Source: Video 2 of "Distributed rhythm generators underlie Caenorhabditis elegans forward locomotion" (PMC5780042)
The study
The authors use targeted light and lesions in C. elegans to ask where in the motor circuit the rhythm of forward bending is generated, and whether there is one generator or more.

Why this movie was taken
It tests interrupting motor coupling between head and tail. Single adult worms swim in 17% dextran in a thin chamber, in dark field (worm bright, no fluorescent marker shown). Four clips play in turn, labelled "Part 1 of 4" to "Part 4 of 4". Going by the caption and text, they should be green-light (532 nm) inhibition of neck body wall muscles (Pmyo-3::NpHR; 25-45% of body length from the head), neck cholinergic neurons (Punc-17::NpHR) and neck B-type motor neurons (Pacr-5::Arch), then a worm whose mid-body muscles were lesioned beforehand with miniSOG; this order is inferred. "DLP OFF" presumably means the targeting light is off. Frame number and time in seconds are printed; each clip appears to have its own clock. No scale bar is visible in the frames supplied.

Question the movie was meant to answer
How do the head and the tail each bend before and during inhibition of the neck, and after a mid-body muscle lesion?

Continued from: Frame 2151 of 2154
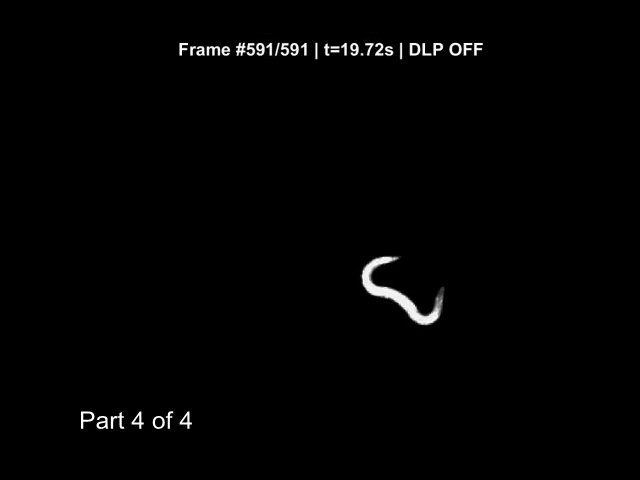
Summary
Cholinergic motor neurons excite body wall muscle on one side while GABAergic D-type neurons are known to relax the other, and the resulting bends travel from head to tail. In the intact state, head and tail share one rhythm: about 1.2 Hz in clip 1, 1.7 Hz in clip 2 and 1.8 Hz in clip 3. Inhibiting neck muscle (clip 1, about 4.1–12 s) flattened the neck by about 4.6 s; the tail paused nearly straight at about 5.3–5.6 s, then alternated at about 1.8 Hz while the head slowed to about 0.4 Hz. Inhibiting neck cholinergic neurons (clip 2, about 2–6 s) slowed the head to about 0.9 Hz while the tail bent at about 2.3 Hz. Inhibiting neck B-type neurons (clip 3, about 2–5.9 s) slowed the head to about 1.5 Hz; the tail flexed more weakly, mostly to one side, with some extra beats 0.4 s apart. Body-wide waves at close to the original rates returned within about 0.6 s of light-off in all three. In clip 4, the worm with lesioned mid-body muscle flexed its tail about once a second while its head took about 7 s per cycle and its mid-body curved only one way.

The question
Answered for these single worms. Before inhibition, head and tail bend as parts of one travelling wave. During inhibition of neck muscle or neck cholinergic neurons, the head bends more slowly and the tail faster than before (movie frames 273–509, 845–961). With neck B-type neurons inhibited, the separation is partial: the tail inserts extra beats early on, then flexes roughly once per head bend (frames 1233–1349). After the mid-body muscle lesion, the tail beats about seven times for each head cycle (frames 1565–2153). A tail faster than the head cannot be a simple relay of head bends, so a posterior rhythm generator is needed or strongly favoured. Which posterior cells generate it, and whether they need tonic descending input, cannot be told from this movie. Frequencies in clips 2 and 3 rest on about 4 s of light each.

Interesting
1. In all three light clips the head slowed and the tail sped up relative to their shared rhythm. The intact rhythm may be a compromise between a slower head generator and a faster posterior one pulling on each other. The clips 1 and 2 changes are clear, clip 3 is weaker; grading the light to vary coupling strength and measuring both frequencies would test it.

2. In the lesioned worm the centre of the tail's swing follows the side to which the head is bent (clip 4, three head reversals), although its beat does not. Mid-body curvature follows neither end consistently, so a descending neural bias is a candidate. This is tentative with so few head cycles; longer recordings, then cutting the nerve cords at the lesion, would test it.

3. In clip 3 the tail stayed on one side in over 90% of the sampled frames during inhibition (about 2.1–5.9 s), with the head biased the other way. Dorsal and ventral posterior drive may become unequal without input from ahead. The bias is clear in this worm but its cause is not; more worms and calcium imaging of posterior dorsal and ventral B-type neurons would decide.

